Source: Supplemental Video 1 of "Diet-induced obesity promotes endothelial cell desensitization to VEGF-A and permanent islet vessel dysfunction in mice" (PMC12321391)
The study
The authors transplant pancreatic islets into the anterior chamber of the eye of male mice, let them engraft and gain blood vessels for 8 weeks, then feed the mice a control or Western diet. They image the grafts in the living, anaesthetised animal and test how the islet vessels behave, including how they respond to the growth factor VEGF-A.

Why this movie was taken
It is the control-diet example, at week 12 of feeding. The recipient mouse (EC-GC3: Cdh5-Cre crossed to Ai38) expresses the calcium sensor GCaMP3 in endothelial cells, and the graft's vessels are formed mainly by these recipient cells. The single grey channel shows GCaMP3, brighter when intracellular calcium rises. One islet graft is shown; each frame is a maximum intensity projection of confocal images. VEGF-A is injected intravenously at 1 min. The printed clock (min:s) runs from 00:00 to 07:59; 106 frames, about 4.6 s apart if evenly spaced. Scale bar 50 µm.

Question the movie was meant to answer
Does endothelial calcium in the islet vessels change after VEGF-A is given, and if so when, where, for how long, and how alike are different vessel segments?

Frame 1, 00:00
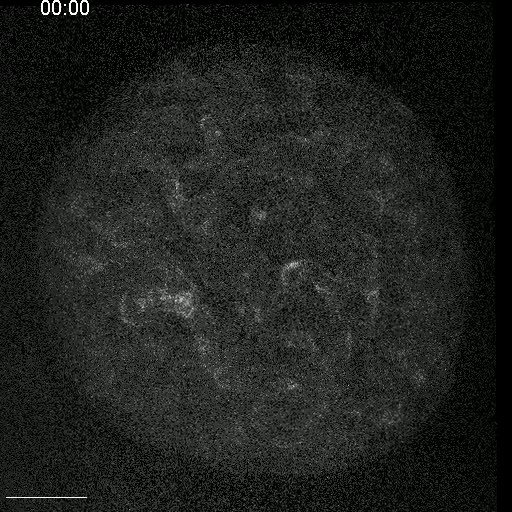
The endothelium of this engrafted islet is at rest, with low calcium in most of its vessels. The roughly spherical graft, about 265 µm across, is a mass of endocrine cells threaded by capillaries that grew in mainly from the recipient's eye; donor endothelial cells can contribute to such vessels too [PMC7695455]. Only these recipient endothelial cells carry GCaMP3, so the faint glow filling the rest of the islet is probably autofluorescence and out-of-focus light.

In native islets, endocrine cells secrete VEGF-A, which keeps the dense capillaries fenestrated and permeable for rapid exchange [PMC7695455]. In other endothelia VEGF-A binding to VEGFR2 activates PLCγ, IP3 then releases calcium from the endoplasmic reticulum, and calcium promotes nitric oxide production and permeability [PMC10575733]; store-operated entry can prolong the rise. The intravenous pulse at 1 min will test whether the endothelium responds and whether segments respond together.

Before the injection, a few segments already stand out: a short, wide stretch left of the islet centre, a curved segment near the centre, and scattered spots. These endothelial cells may have higher resting calcium or be firing spontaneously, but more reporter, or several vessel walls overlapping in the projection, would look the same in one frame. Most of the network is barely distinguishable, leaving ample room for a calcium rise to show.

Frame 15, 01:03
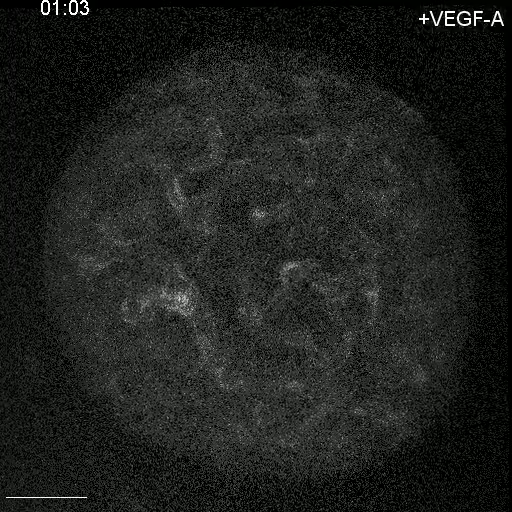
The islet endothelium stayed at rest through the minute before VEGF-A and shows no clear response yet, about 3 s after the nominal injection time. The same few segments, including the wide stretch left of centre and the curved one near the centre, held roughly the same GCaMP3 signal throughout, and no flash or travelling wave appeared in the rest of the network. This steadiness makes repeated spontaneous firing a less likely reason for their brightness. A lastingly higher resting calcium, more reporter or overlapping vessel walls remain possible. A vessel loop in the upper left looks slightly clearer now, but the difference is small enough to come from noise or a slight shift of the tissue.

The absence of a response says little so far: the VEGF-A must still travel through the circulation to the eye, bind VEGFR2 and activate PLCγ before calcium can rise. The quiet minute does provide a stable baseline, so a later, sustained rise across many segments would be hard to explain as spontaneous activity, though the movie has no vehicle injection to rule out an effect of injecting itself.

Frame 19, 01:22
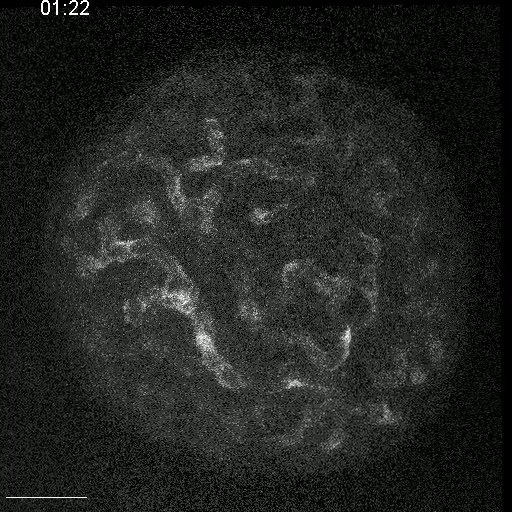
The islet endothelium is now responding: calcium rises in many vessel segments within about 10-20 s of the VEGF-A injection. GCaMP3 changes little at 01:08, strengthens faintly in a few segments by 01:13, then climbs clearly through 01:17 and 01:22, revealing capillaries that were almost invisible at rest. The delay fits blood-borne delivery followed by VEGFR2-PLCγ signalling and IP3-driven calcium release, though added flow from the injection could contribute. The surrounding islet glow does not rise, so this is not general brightening.

Separate segments rise nearly together rather than behind one travelling front, as expected if VEGF-A arrives by blood; local spread between cells is still possible. The response is uneven. It is strongest in the vessel descending from the wide stretch and at a bend lower right of centre, while the curved central segment barely changes. Extra reporter alone would have amplified a calcium rise there, so those cells are probably not yet responding, or already have high calcium.

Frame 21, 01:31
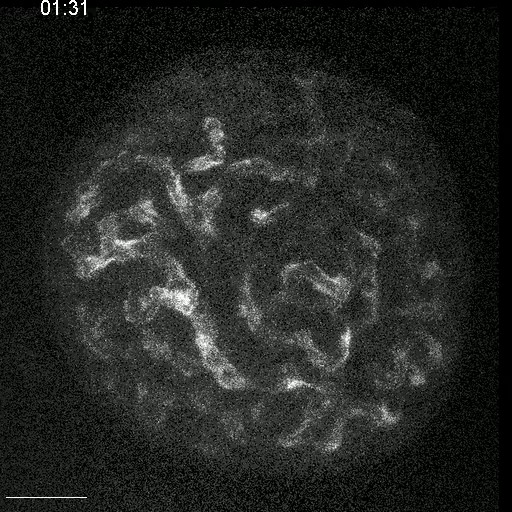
The endothelial calcium response is still building and recruiting more of the islet, about 30 s after VEGF-A. GCaMP3 rises further in the left-hand capillary cluster, the upper-left loop and the short branches near it. Fainter vessels along the lower-left margin become discernible mainly by 01:31, later than the first responders. Meanwhile the right arm of the lower-right bend and the brightest part of the descending vessel level off after a fast first step, so their initial store release may be spent or balanced by pumps, while the bend's left arm is still climbing.

The central curved segment, which had barely changed, now brightens along its continuation toward the right, so part of it was late rather than unresponsive. Staggered timing could reflect differences in perfusion, VEGFR2 abundance or calcium-store release; this movie cannot separate them. Late cells lie in several places, still without a single travelling front. Tissue between vessels stays dark, supporting a rise within the endothelium, and no recovery has begun.

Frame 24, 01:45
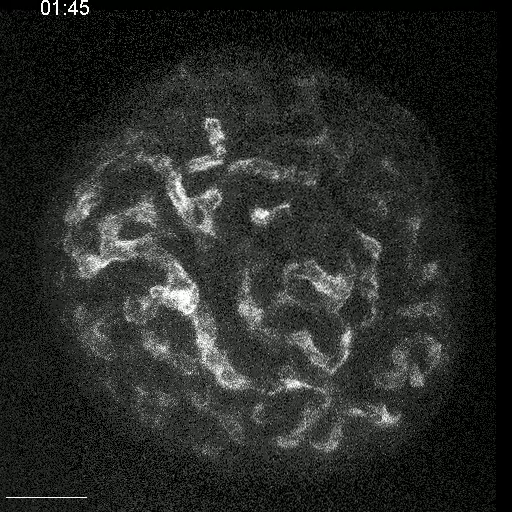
The islet endothelium is still raising its calcium about 45 s after VEGF-A; this is a climb, not yet a plateau. Averaged over the vessels, GCaMP3 above its resting level is about 1.5 times what it was at 01:31. Even early responders gain: the wide stretch and the descending vessel, especially its lower part, keep rising. Only the right arm of the lower-right bend stays level, while its left arm brightens strongly. The fork beside the upper-left vessel, the segment right of the descending vessel and the capillary loops near the right margin also strengthen, linking patches into more continuous vessels.

Several vessels now show paired bright walls around a darker lumen, as expected for GCaMP3 in endothelial cells rather than signal in the blood. First responders have stayed raised for over 20 s and most are still climbing, so calcium is not simply spiking and clearing; continued VEGFR2 signalling with store-operated entry is probably now adding to the first release. The upper right remains faint, through weaker responses, little reporter, or sparse or deep vessels.

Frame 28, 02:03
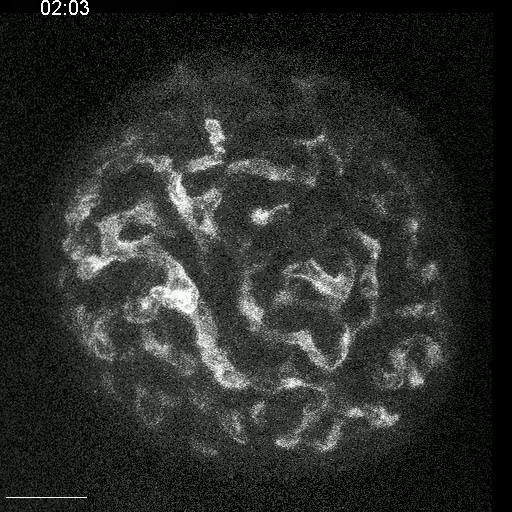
The islet endothelium keeps raising its calcium a full minute after VEGF-A, though more slowly. Averaged over the vessels, GCaMP3 above rest grows by about another quarter since 01:45. The wide stretch and upper descending vessel gain only modestly, but the lower descending vessel, upper-left vessels, central curved segment and both arms of the lower-right bend rise further. The right arm had paused earlier, so it appears to respond in two steps: a fast rise, then a slower climb. A fast store release followed by store-operated entry would produce that sequence, but the movie does not show the calcium source.

A thin branched capillary in the upper right gradually emerges by 02:03, and the loops along the lower-left margin are better defined. Some upper-right endothelium therefore carries the reporter and is probably responding late and weakly. The compact spot with a fine process above the islet centre has brightened several-fold since rest, in step with the vessels. It is therefore probably a reporter-carrying endothelial cell, perhaps isolated or at a sprout tip, rather than an autofluorescent cell. No recovery has begun.

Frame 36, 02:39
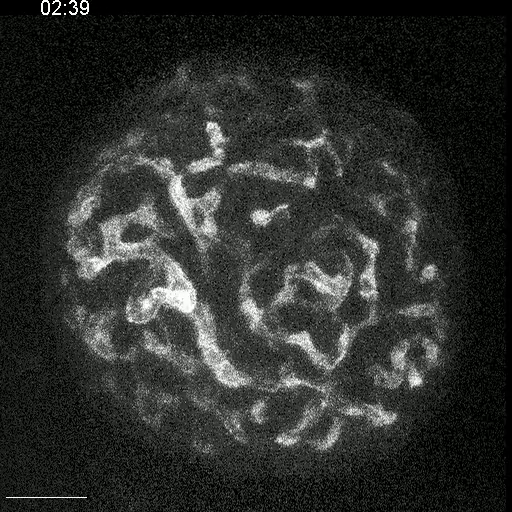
The islet endothelium is completing its calcium rise about 100 s after VEGF-A, and the slower segments are catching up. The wide stretch and upper-left vessels now change little, but the descending vessel and the V-shaped lower-right bend still gain. A brief emptying of the endoplasmic reticulum would struggle to explain a rise lasting well over a minute. Continued calcium entry, probably store-operated, remains the better fit.

The largest gains are in the right half of the network. The upright vessel right of the centre and the vessel along the right margin increase by about half or more, a fine arc above the central curved segment appears by 02:17 and persists, and the upper-right branches become more continuous. These are slow responders, perhaps reached by less VEGF-A or carrying less VEGFR2. The lower-left loops blur slightly but keep their signal, so there is no local recovery there.

The vessel network has also drawn inward, by about 1% over this interval and more than 2% since rest. The graft may be losing some blood volume if VEGF-A has lowered vascular pressure, though nothing here measures flow.

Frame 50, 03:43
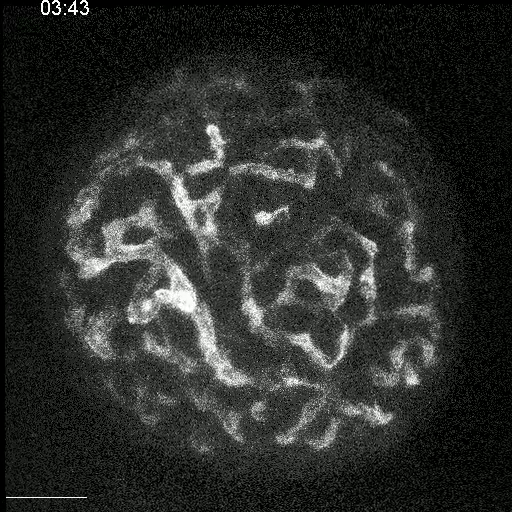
The islet endothelium reaches its highest calcium in this interval, at about 03:00-03:30, and still holds nearly all of it at 03:43, about 2 min 45 s after VEGF-A. GCaMP3 remains high in the wide stretch left of centre, its descending vessel, the upper-left vessels and the V-shaped lower-right bend. The upright vessel right of centre and the right-hand loops have slipped slightly from their peak, too little to count as recovery. Such persistence probably needs continuing receptor signalling and calcium entry to offset pumping out of the cytosol.

One faint capillary limb, running up from the small loop beside the wide stretch, had been gaining for about a minute and now becomes clear, so it is probably another slow responder. Neighbouring segments keep their differences in signal without flashing in turn, so the response is sustained rather than visibly oscillating at this sampling rate.

The whole vessel network is now about 3% narrower than at rest, roughly 9 µm across the graft, and some vessels have thinned. A fall in blood volume or pressure could do this. Because vessels at every margin move toward the centre, sideways drift cannot, and a depth change alone is an unlikely cause.

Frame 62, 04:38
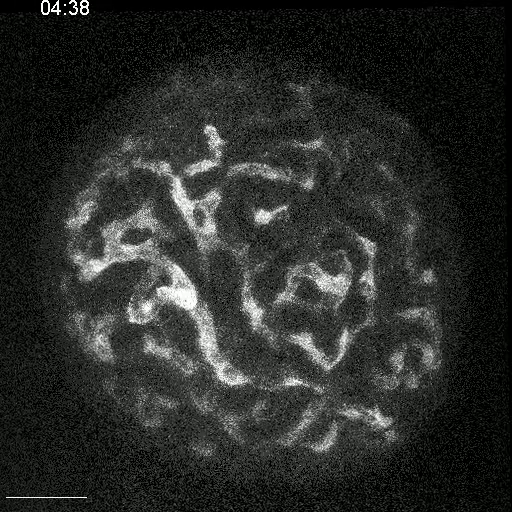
The islet's main vessels still hold most of their calcium more than 3.5 min after VEGF-A, while the late and weak segments at the right begin to recover. Averaged over the network, GCaMP3 above rest has fallen by about a tenth since 03:43. It stays high in the wide stretch, its descending vessel and the V-shaped lower-right bend and slips somewhat in the upper-left vessels, so calcium entry is probably still close to offsetting pumping out of the cytosol there.

The long vessel along the right margin dims gradually from about 04:02 and has lost about half of its rise by 04:38. The thin upper-right branches and right-hand loops lose nearly as much. These were among the last to rise and are the first to fall, as expected if they receive less VEGF-A or carry less VEGFR2, so that pumps overtake calcium entry sooner. The tissue glow at the right margin has not dropped below its resting level, so that margin has not simply left the imaged depth, although a small local shift may contribute. The bright central vessels argue against substantial uniform bleaching, and no segment flashes or oscillates visibly.

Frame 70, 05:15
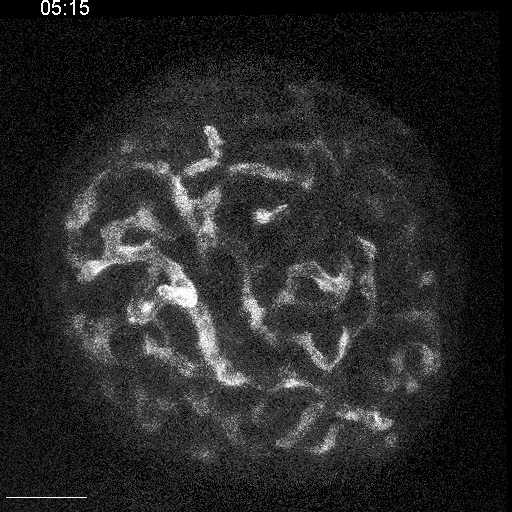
The islet's calcium response is becoming more uneven a little over 4 min after VEGF-A: the right half recovers while the left-hand vessels slip more slowly. GCaMP3 is unchanged in the descending vessel and falls by only about a tenth in the wide stretch and much of the upper-left network. To the right of centre, the central curved segment dims, the small capillary loop loses its upper rim, the upright vessel beside it loses about a third of its signal, and the left arm of the V-shaped bend becomes thinner and fainter by 05:15. The right arm of the same bend does not fall. The right-margin vessel, already patchy, is now barely traceable.

The fading is gradual and now reaches vessels well inside the islet, so decline is no longer confined to weak marginal vessels. Receptor signalling or calcium entry may be waning there, letting calcium pumps get ahead. A tilt would be expected to brighten one side as the other fades; the upper-left margin weakens slightly too, so a tilt is not the simplest explanation. The remaining signal in most of these vessels shows that recovery is at most partial.

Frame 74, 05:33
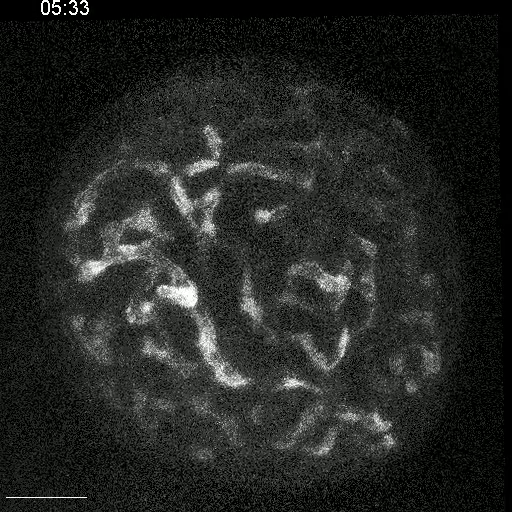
The islet's calcium response now drops on the left as well, about 4.5 min after VEGF-A. Averaged over the network, GCaMP3 falls more than twice as fast as in the previous interval. The arched vessel leading into the wide stretch loses nearly half its signal in 18 s, and the upper-left vessels, the fork beside them, the small ring and the upright vessel right of the descending vessel all dim together. The wide stretch stays brightest, the descending vessel remains clearly raised, and the right arm of the V-shaped bend barely changes.

A fall shared by many separate vessels suggests a common cause, such as VEGF-A clearing from the blood or its signalling ending across the network, after which pumps outpace calcium entry. The differences that remain would then reflect each segment's own entry and removal. The compact spot above the centre and its fine process, which rose with the vessels, now fall with them, as expected if this is an endothelial cell. A shared drop could also come from a change of focus, but segments that hold steady beside falling ones make that a weak explanation.

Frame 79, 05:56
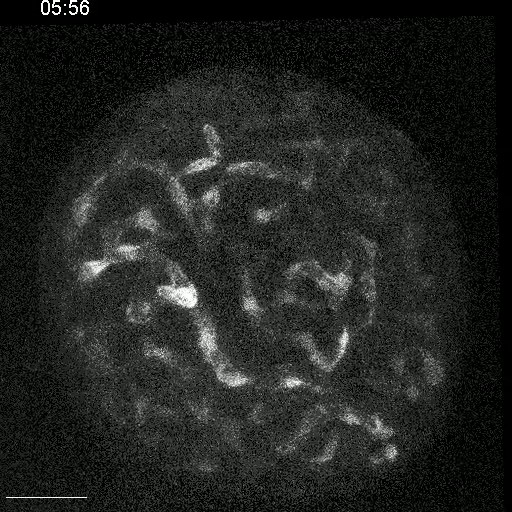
The islet's calcium continues to fall almost 5 min after VEGF-A, now in most left-hand capillaries. The loop above the arched vessel loses its left limb, the fork and the upper-left vessel beside it lose about 40% of their signal, and the small ring below the wide stretch weakens by nearly half, mostly between 05:38 and 05:47. Within a shared decline, each segment still recovers at its own pace, probably as signalling and calcium entry wane and pumps take over.

The descending vessel loses only about a fifth and the right arm of the V-shaped bend stays bright, so some responders remain clearly raised. The wide stretch also holds, but it was bright before VEGF-A, making it a weaker gauge of the response.

Fading on both sides is harder to explain by a simple left-right tilt. The spot at the lower-right edge stands out only because its neighbours fade faster; it too is dimming. A real fall in endothelial calcium is therefore the better reading, although local tissue movement leaves its exact size uncertain.

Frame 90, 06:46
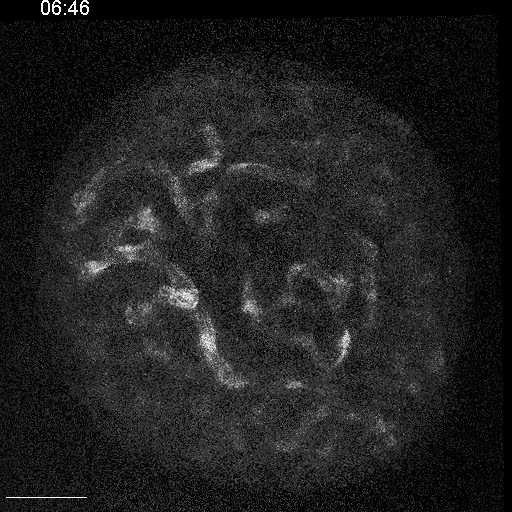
The islet's endothelial calcium is declining across most of the network by about 5 min 45 s after VEGF-A, though not to rest everywhere. GCaMP3 fades progressively in the lower-edge capillaries and in the left arm and vertex of the V-shaped bend. The short segment beyond the descending vessel's lower end weakens too. This gradual loss fits falling VEGFR2 signalling or calcium entry, with pumps clearing calcium faster than it enters.

Recovery remains uneven: the right arm of the V stays bright while its left arm nearly disappears, and the descending vessel keeps a raised upper part as its lower end dims. Neighbouring endothelial cells may therefore shut down calcium entry at different rates.

The wide stretch, bright even before VEGF-A, now dims as well, and the lower-right spot loses half its signal with the rest. The haze between vessels is less than a tenth below its resting level, so bleaching or a small focus change can account for only a minor part of these much larger losses.

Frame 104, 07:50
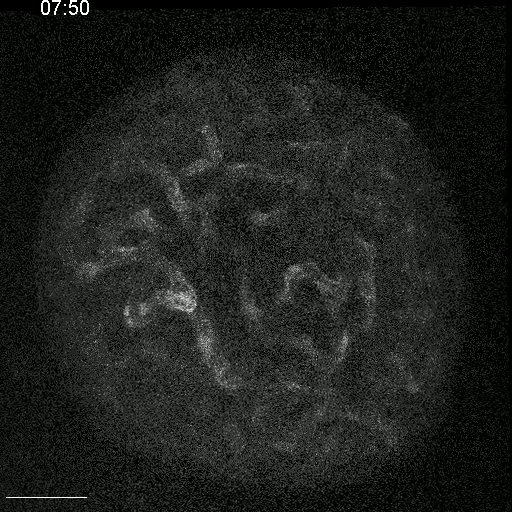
The islet's endothelial calcium keeps falling almost 7 min after VEGF-A, now including vessels that had held it longest. GCaMP3 fades steadily in the upper descending vessel, the left cluster and the upper-left margin. The right arm of the V-shaped bend stays bright until about 07:10-07:20, then dims too. This loss over minutes, far slower than the first step of the rise, fits waning signalling and calcium entry while pumps clear the cytosol. The upper descending vessel still carries more than twice its resting signal, so recovery there is incomplete.

Not every segment declines: the small ring beside the wide stretch, the loop right of centre and the upright vessel to its right keep a nearly constant signal, somewhat above rest, and simply stand out more as their neighbours fade. These cells may have settled at a slightly raised calcium level rather than regaining it. Haze between vessels is less than a tenth lower than at rest, so bleaching is at most a small part of the loss. The vessel pattern increasingly resembles the resting one, which also favours real recovery over a lasting loss of focus.

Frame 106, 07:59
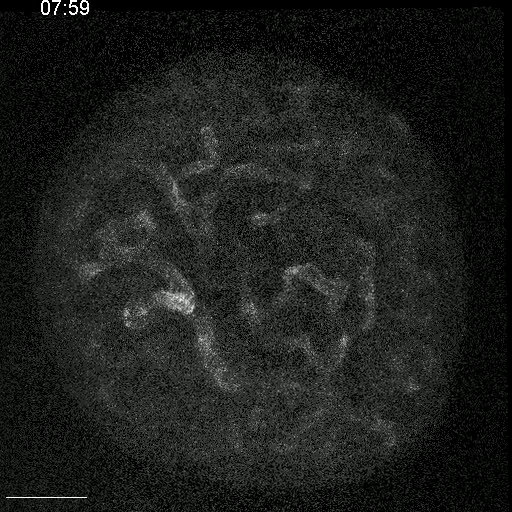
The islet endothelium ends the recording mostly but not fully recovered, with no clear change in calcium over these last 9 s. The upper descending vessel, barely visible before VEGF-A, still holds about a quarter of its rise about 7 min after the injection, as does the right arm of the V-shaped bend, so calcium there has probably not returned to rest. Most marginal capillaries have come back to within about a tenth. The wide stretch looks slightly brighter at 07:59, but the difference is small enough to be noise or a slight shift rather than new calcium signalling.

Overall, VEGF-A was followed within 10-20 s by a rise across many segments, a climb of about 90 s, a peak held for about 2 min and a slower, uneven decline; the network stayed above half its peak for about 4 min. This fits VEGFR2-driven store release followed by sustained calcium entry, which probably wanes at different rates between segments. Without a vehicle injection the cause is not proven. Movement and slight bleaching leave the exact size of the decline less certain than the rise, but not its occurrence.

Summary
The recipient's endothelial cells line this islet graft's capillaries, and calcium helps them convert growth-factor signals into nitric oxide production and permeability. During the first minute most segments were at rest, with only a few showing steady GCaMP3 signal. Calcium rose across many segments at 01:13-01:22, within about 10-20 s of the nominal VEGF-A injection. It kept climbing, to about two thirds of its peak at 01:45 and four fifths at 02:03, and stayed within 10% of peak from about 02:20 to 04:25. Late, weak segments on the right fell first, by 04:38. Many left-hand vessels dropped together at 05:15-05:47, and the descending vessel and right arm of the V-shaped bend recovered last, after about 07:00. At 07:59 about a tenth of the average rise remained. In other endothelia VEGF-A acts through VEGFR2-PLCγ to release stored calcium and activate eNOS [PMC10575733], and store-operated entry could prolong the rise; that sequence fits but was not tested. The decline means removal outpaced entry, perhaps as VEGF-A left the blood or entry channels closed. In cultured endothelial cells PLCγ1 phosphorylation was still high at 7 min [PMC7695455], so fading receptor signalling is not the only explanation.

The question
Yes: endothelial calcium rises after VEGF-A. Most visible segments responded (00:00 against 03:43), most beginning within about 20 s of each other without one travelling front. Averaged vessel signal stayed above half its peak for about 4 min, from about 01:35 to 05:40. Segments differed more in time course than in onset: half-rise ranged from about 01:22 to 02:12 and half-recovery from about 04:33 to 07:17, and late risers tended to fall first. The left-hand network and descending vessel were strong; the upper-right branches were late, weak and brief. Differences in reporter level, depth and perfusion prevent ranking their sensitivity. Haze between vessels ended less than a tenth below rest, so bleaching or focus change explains little of the decline. The study's Western-diet example also begins to rise within about 10-20 s of injection, but it is not a vehicle control, so VEGF-A is not proven as the cause.

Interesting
1. The compact cell with a fine process above the centre follows the response: faint at 00:00, about five times brighter at 03:43 and dim again at 07:59. It may be an isolated endothelial cell or sprout tip (moderate confidence). Endothelial staining and lumen labelling would test this.

2. The two arms of the V-shaped bend keep different time courses. The right arm is half-raised by about 01:22 and half-recovered only after 07:10; the left follows about 20 s later and recovers about 2 min earlier. Adjoining endothelial cells may therefore start and end calcium entry independently (moderate confidence). Repeat injections with a calcium-independent reference fluorophore would show whether the difference is reproducible.

3. The vessel network shrinks inward by about 1% at 01:08-01:22 and about 3% by 03:43, then partly re-expands, ending about 2% smaller than at rest. A vessel in the upper left and the lower descending vessel also narrow between 01:45 and 03:43. Blood volume or pressure in the graft may fall after the injection, and such a change could itself affect endothelial calcium (moderate confidence for the shrinkage, low for its cause; the Western-diet example shows no matching contraction). Plasma dextran imaging and blood pressure, with a vehicle control, would test this.

